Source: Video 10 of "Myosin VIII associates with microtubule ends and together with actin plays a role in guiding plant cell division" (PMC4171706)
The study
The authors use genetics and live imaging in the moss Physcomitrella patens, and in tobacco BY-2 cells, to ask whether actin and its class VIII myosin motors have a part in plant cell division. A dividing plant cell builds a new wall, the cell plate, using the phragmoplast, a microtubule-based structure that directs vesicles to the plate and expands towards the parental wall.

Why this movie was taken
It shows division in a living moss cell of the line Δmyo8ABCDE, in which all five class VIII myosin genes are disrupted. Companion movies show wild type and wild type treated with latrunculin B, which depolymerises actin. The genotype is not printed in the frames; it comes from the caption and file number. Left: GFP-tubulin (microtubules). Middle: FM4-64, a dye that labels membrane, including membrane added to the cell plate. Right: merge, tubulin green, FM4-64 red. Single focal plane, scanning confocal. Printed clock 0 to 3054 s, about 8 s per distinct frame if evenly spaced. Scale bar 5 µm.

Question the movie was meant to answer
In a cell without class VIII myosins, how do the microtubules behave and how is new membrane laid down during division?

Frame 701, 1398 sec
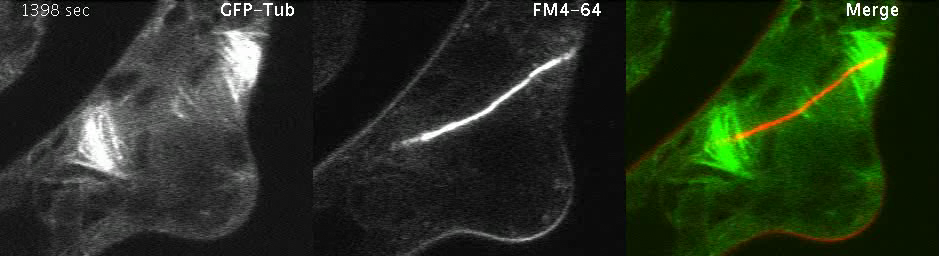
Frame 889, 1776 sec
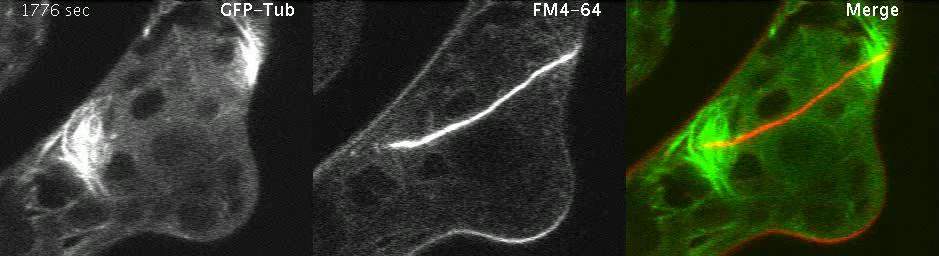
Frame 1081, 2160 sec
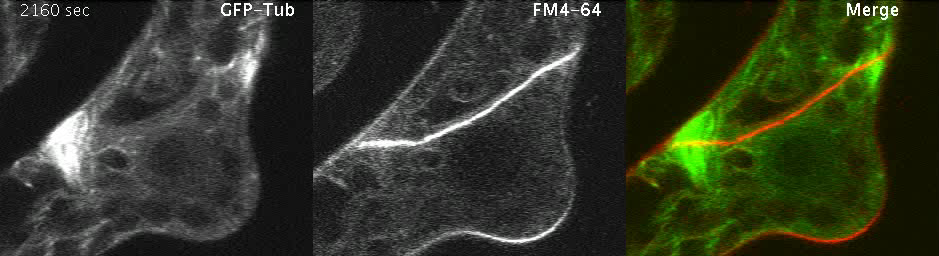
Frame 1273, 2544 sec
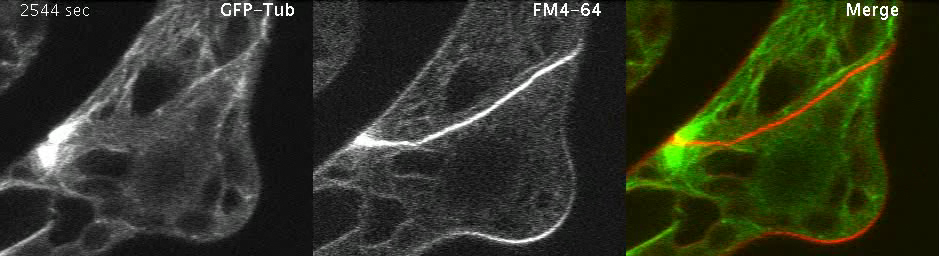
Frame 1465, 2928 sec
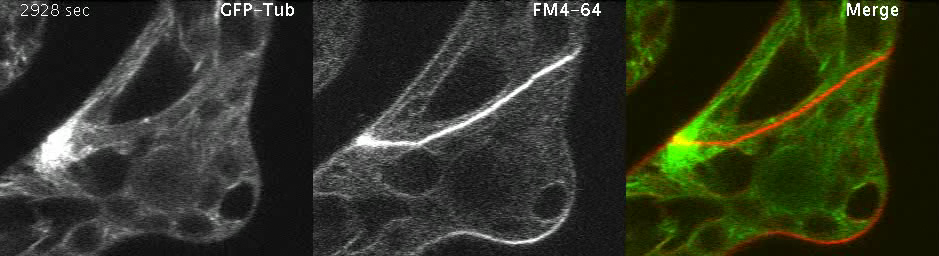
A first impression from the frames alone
The last gap fills from both sides: a separate FM4-64 patch forms at the cortex and joins the paused tip. Seen: the tip makes little net progress from about 1902 to 2034 s. Meanwhile an FM4-64 patch gathers at the wall where the tubulin wedge meets the cortex, and tip and patch join between about 2088 and 2160 s. Established: cell plates are usually described as growing centrifugally by fusion at their margin. Inference: the cortical site may collect vesicles, or the parental membrane may grow inward, before the plate arrives. If so, some attachment-site identity survives without class VIII myosins. In one focal plane the patch could also be part of the same plate curving back into view.

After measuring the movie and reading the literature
New wall fills its last gap by patches
In one moss cell without class VIII myosins, extra membrane gathers beside the old cell wall before the slow edge of the new wall joins it, but this was seen at only two of four wall contacts, one of them in a normal cell, and a single focal plane cannot tell whether the two pieces were ever truly apart.

First, what is missing. Whether the patch was truly apart from the plate needs z-stacks, and whether the wall is a marked site needs a marker and more cells. None can be run here, so cause and mechanism are untested.

A plant cell plate is usually drawn as a disc growing outward until its rim meets the old wall. In one myosin VIII mutant cell, the first reader saw the slow left tip hesitate while a second membrane body formed at the wall and then joined it.

That event is in the pixels, once. The tip gains only about half a micrometre between about 1900 and 2034 s. FM4-64 inside the wall at the meeting point exceeds every other stretch of that wall from 1944 s, clearly from 2016 s (147 v 109), but not at 1920 s. A valley separates patch and tip at 2052 and 2136 s and is gone by 2172 s; it is shallow at 2088-2112 s. The peak moves from beside the wall to about 1 um off it at 2124 s, so the bead that joins may be a second body. Drift is negligible.

How general is it? Four margins meet a wall in the mutant and wild-type movies. Two show a wall-adjacent patch: the mutant left, and the wild-type right at 721-727 s, where the valley is only 15 and then 5 grey levels, and the signal falls at 740-747 s before the edge arrives. The mutant right and wild-type left show none. One cell per condition cannot show a mutant difference.

The event may be ordinary patchy growth. At the same mutant margin one patch stood off the edge 3-4 um from the wall at 1704-1740 s and was absorbed by about 1824 s. By eye, spots precede both mutant margins and a body precedes the latrunculin tip. The wall patch lies where the outer microtubules of the arriving phragmoplast meet the cortex. I give this about 50%.

The main rival is geometry, about 30%: the plate touches the right wall first, and attachment creeping round the perimeter could close a notch in this plane. Asynchronous attachment is known in Arabidopsis. A marked cortical site is not excluded, about 12%; survival of site identity without class VIII myosins cannot be judged.

The source paper reports non-uniform deposition in this genotype, and Figure 7B shows this cell just before contact without comment. In tobacco, endosomes merge with the plate edge and actin-sensitive gaps fill in. What remains new is one late, wall-adjacent case in moss.

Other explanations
(1) Same plate, out of plane, about 30%. The plate touches the right wall first (about 1350-1480 s), so contact may travel round the perimeter and close a notch in this plane. For: single plane, oblique kinked plate, asynchronous attachment in Arabidopsis (PMC10355833); diffuse filling at 2088-2112 s. Against: a patch also occurs 3-4 um from the wall. Not excluded; z-stacks needed, none exist for this cell.
(2) Pre-marked docking site or ingrowth of parental membrane, about 12%. For: wall-local excess for over 2 min before joining; wall-linked V shape at 2064-2118 s. Against: a patch forms away from the wall; absent at 2 of 4 contacts. The maximum moves only slightly along the wall before joining, y=146 (2016 s) to 143 (2112 s), which does not argue against a fixed site. No site marker.
(3) Endosome or other membrane in the cytoplasmic corner, about 8%. For: spots pass near the wall at 1722-1800 s; the wall patch and the joining bead are at different places. Against: growth over about 2 min.
(4) Noise, drift, bleed-through or display scaling: not supported.

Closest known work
Nearest: PMC2490694 (opened, passages): BY-2 with FM4-64; endosomes move to and merge with the plate edge; an actin inhibitor makes the emerging plate temporarily discontinuous, blanks fill in, and fusion with the wall is delayed. What is left as new: one late, wall-adjacent patch in a moss mutant before contact, with a weak wild-type counterpart.
PMC4171706 (opened): source; non-uniform deposition in the same genotype, last gap not described.
PMC10355833 (opened, passages): Arabidopsis; unilateral, asynchronous attachment. Supports the out-of-plane rival.
PMC7866812 (opened, passages): katanin mutant EM; discontinuous cross walls, static.
PMC3877765 (opened, passages): review; exocyst in plant cytokinesis, no direct match.
PMC10998459 (abstract opening only): bidirectional cytokinesis in angiosperm male meiosis; different system.
Memory lead only, not found by search: moss Sec6 positioned before membrane arrival.

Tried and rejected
First zoom was on the wrong rows. First Video 9 kymograph missed the plate axis. Automatic peak count (9L 5/78, 9R 16/124, 10R 1/139, 10L 110/184, 11L 89/147 frames) is not used, because the 10L line included the parental wall and the threshold failed on the right margin. Brightness over time was rejected because the display drifts. A mutant-only claim was dropped after Video 9. On rechecking, three earlier statements were narrowed: wild-type joining (signal falls at 740-747 s), movement along the wall as evidence against a fixed site, and the 2136 s separation as a strong statistic (two frames only).

